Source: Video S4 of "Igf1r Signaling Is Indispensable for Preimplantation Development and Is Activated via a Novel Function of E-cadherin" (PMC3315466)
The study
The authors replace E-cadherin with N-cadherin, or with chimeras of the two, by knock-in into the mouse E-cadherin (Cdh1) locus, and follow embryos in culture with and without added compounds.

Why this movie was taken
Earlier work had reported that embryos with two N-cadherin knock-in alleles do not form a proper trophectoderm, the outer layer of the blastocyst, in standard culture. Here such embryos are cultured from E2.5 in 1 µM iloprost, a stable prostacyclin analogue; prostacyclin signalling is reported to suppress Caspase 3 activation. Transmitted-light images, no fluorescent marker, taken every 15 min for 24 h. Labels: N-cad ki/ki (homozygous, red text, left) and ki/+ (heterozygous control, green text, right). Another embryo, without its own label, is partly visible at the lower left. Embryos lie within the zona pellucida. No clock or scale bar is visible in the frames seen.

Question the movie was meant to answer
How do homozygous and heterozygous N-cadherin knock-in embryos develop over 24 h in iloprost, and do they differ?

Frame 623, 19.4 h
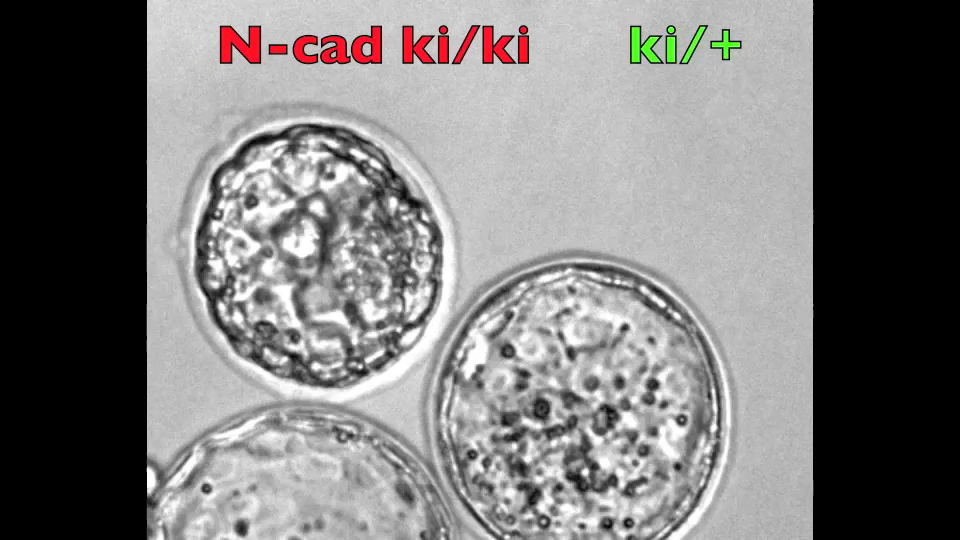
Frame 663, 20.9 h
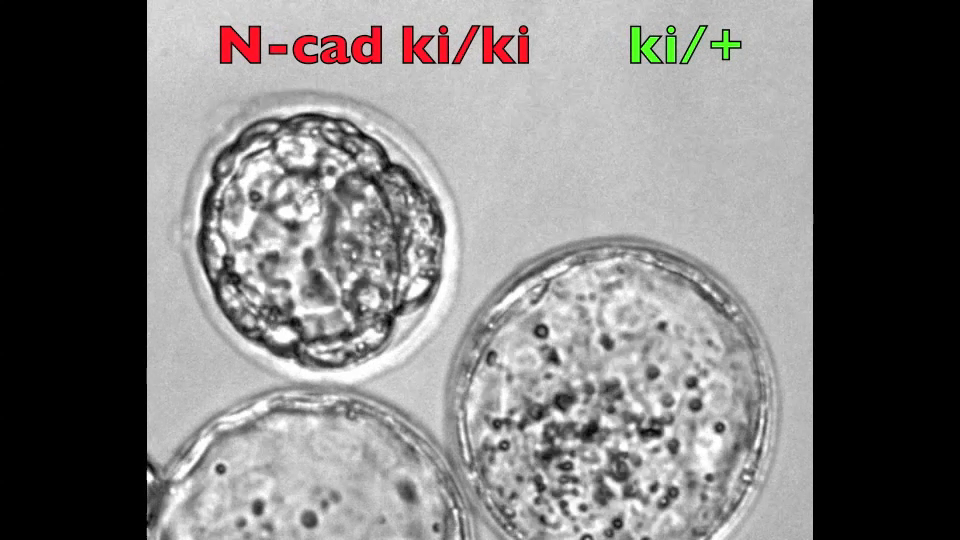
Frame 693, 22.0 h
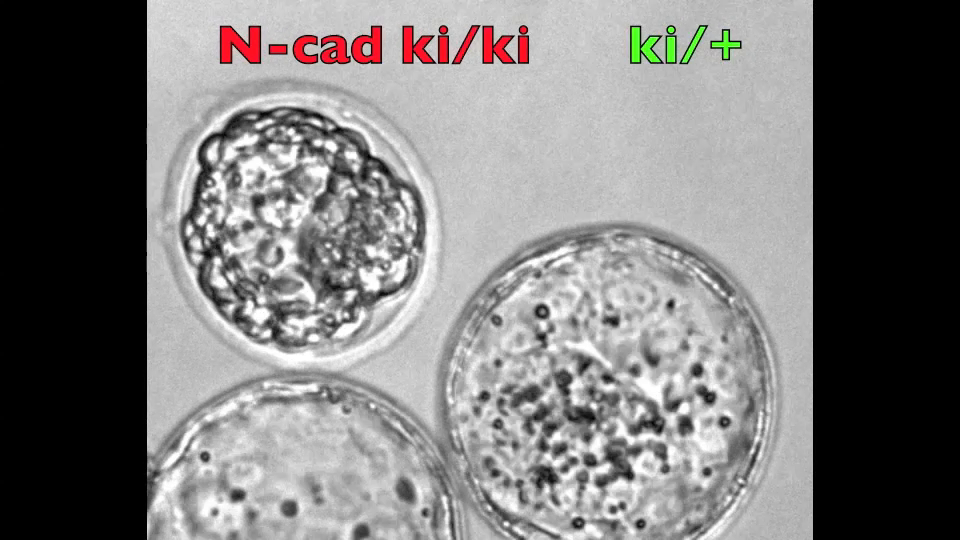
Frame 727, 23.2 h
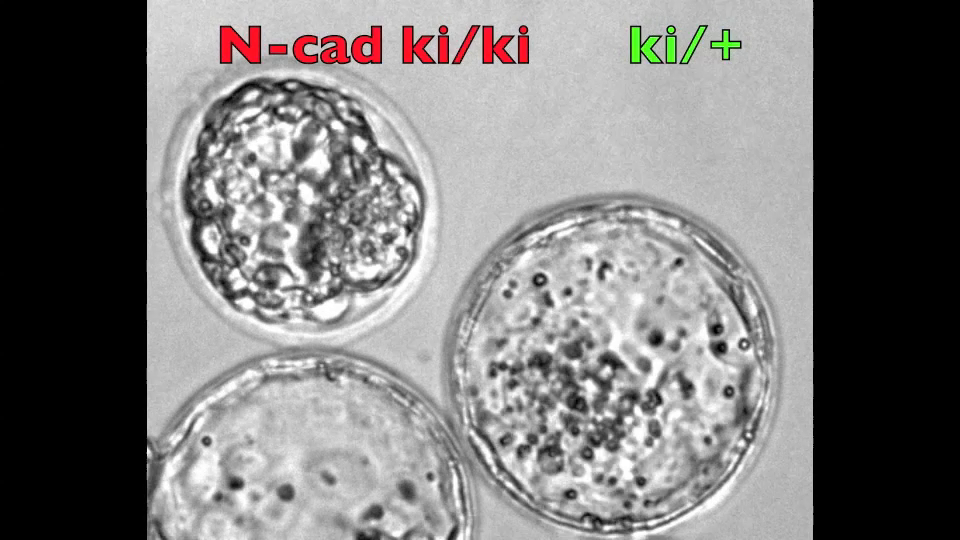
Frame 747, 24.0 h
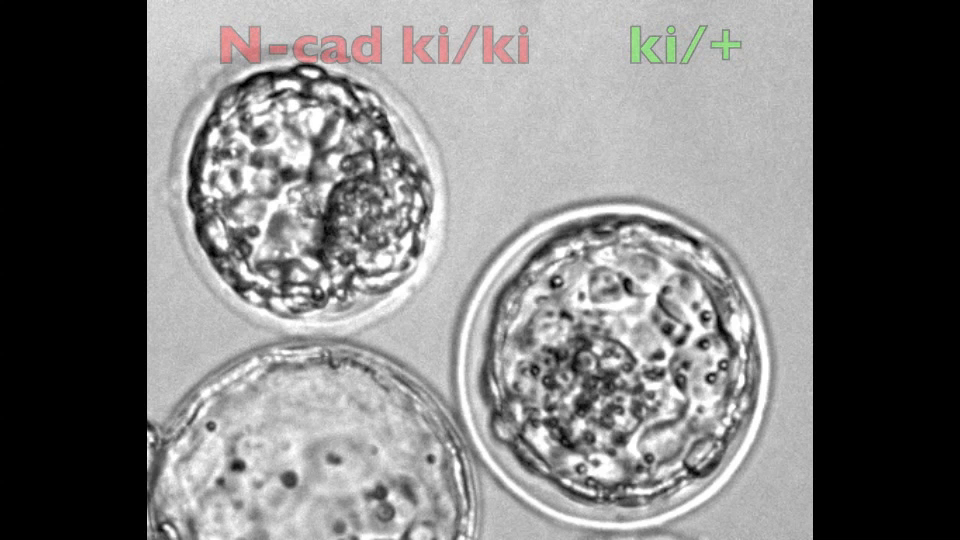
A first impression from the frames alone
A bright branched line appears in the control's cavity wall before its late leaks. A bright streak is visible at 21.9 h and becomes Y-shaped or star-shaped by 22.6–23.3 h. The embryo then leaks slightly at about 22.7 h and abruptly by 24.0 h. A branched clear line has the geometry expected of cell borders meeting at a vertex, so it could be an opening intercellular cleft or a multicellular junction under tension that marks a future breach. It could also be a fold, the thin margins of flattened cells or refraction.

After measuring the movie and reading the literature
Bright cell borders in an embryo before collapse
A bright branching line in the wall of a control mouse embryo is real, but it behaves like the edges of cells changing shape rather than a crack, and only 2 of 7 collapses seen across the movies had such a strong line beforehand.

Three tests the claim needs could not be run: an outside dye to place the leak, a junction or membrane marker, and a reliable size curve. My size fits failed, so the slight leak near 22.7 h is unconfirmed.

What is seen is a set of bright edges in the control embryo's wall, in about 14 successive distinct images, so not a blending artefact. A faint streak at 681 strengthens about threefold in patch size at 695. It becomes a U round a pale body, then a Y, then a closed oval at 735-741 and the edge of a polygon at 745, beside a second round body. The embryo then collapses. The bright patch was largest at 701 and did not widen before the drops.

A blastocyst wall is one sheet of flat cells, so bright lines meeting at vertices are most simply cell margins. That half of the first reading is plausible but unlabelled. The same kind of border is visible in several expanded embryos in Figure S4, in Video S1, and in the Video S8 N-cad ki/ki embryo, where it lasts to the end without collapse.

As a sign of a coming leak it fares poorly. Of 7 abrupt collapses I could view, a strong line came before 2 (S4 at 749, S8 wild type at about 330), only pale borders before 2 (S1, S6 mutant), and none before 3 (S4 at 595, S3 at 623, S6 control at 381). The two positive cases do count against my reading, as does the S3 network that was followed by a partial shrinkage, and the enlarging ring in S4. These are counts by eye, not blind.

My first draft suggested that a rounded wall cell precedes collapse. I checked its base rate. It was present before 4 of 7 collapses, but rim bulges also appear in roughly 15-18 of 48 earlier images of the S4 control with only a mild shrinkage. I withdraw it as a sign. Mitosis and cell death remain untested.

The paper mentions expansion-collapse pulsing but, in the passages read, no such line; Figures 4, 5 and S4 do not comment on it. The nearest paper opened, PMC11744050, shows junction leaks around rounding mitotic cells in MDCK layers. Little is left as new: ordinary cell borders, unusually bright in one embryo.

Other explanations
1) Opening cleft or tense vertex marking the breach, 0.12. For: vertex-like shape; strong line before 2 of 7 collapses. Against: 3 of 7 collapses with none and 2 with only pale borders; S8 ki/ki lines with no collapse; patch largest at 701 then smaller. The leak site is unknown, so this is not refuted.
2) Dying or extruding cell, blister or vacuole enlarging in the wall, 0.13. For: ring grows 735-745 round the same disc and granule. Against: no fragments seen. No death marker.
3) Wall fold, focus or depth effect, 0.10. For: larger bright areas just after the 595 collapse; S3 network after collapse. Against: embryo still expanded at 695-745 and nuclei and granules about as sharp.
4) Frame blending or compression: rejected.

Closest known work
Nearest paper opened: PMC11744050 (passages). Same: leaks at junctions of rounding mitotic cells in a simple epithelium. Different: MDCK cells, streptavidin leak assay, DNA stain; no blastocyst, no transmitted-light line.
PMC12043133 opened (passages): mouse blastocyst collapse, a Na+ rise in trophectoderm before one; no wall line.
PMC6912163 opened by search: no mention of collapse or mitosis.
Not opened: PMC7132200 (abstract; E-cadherin lowered in mitotic rounding, fly); PMC6993169 and PMC10546075 (abstracts; human collapse as outcome marker). From memory only, not found and not opened: Chan et al. 2019, mitotic trophectoderm cells before blastocyst collapse.
Left as new: only that transmitted light shows these borders brighten late in one control embryo; Figure S4 shows such borders are ordinary.

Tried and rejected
Circle fits for embryo size failed on overlays; no drop sizes quoted. Empty run. Whole-interior bright count discarded because it used bad circles. Widening before each drop: not seen. Rounded wall cell as a sign of collapse: 4 of 7 collapses, but bulges in roughly a third of images without abrupt collapse, so dropped. S6 stills were few and the embryo moves; S5 only an overview.

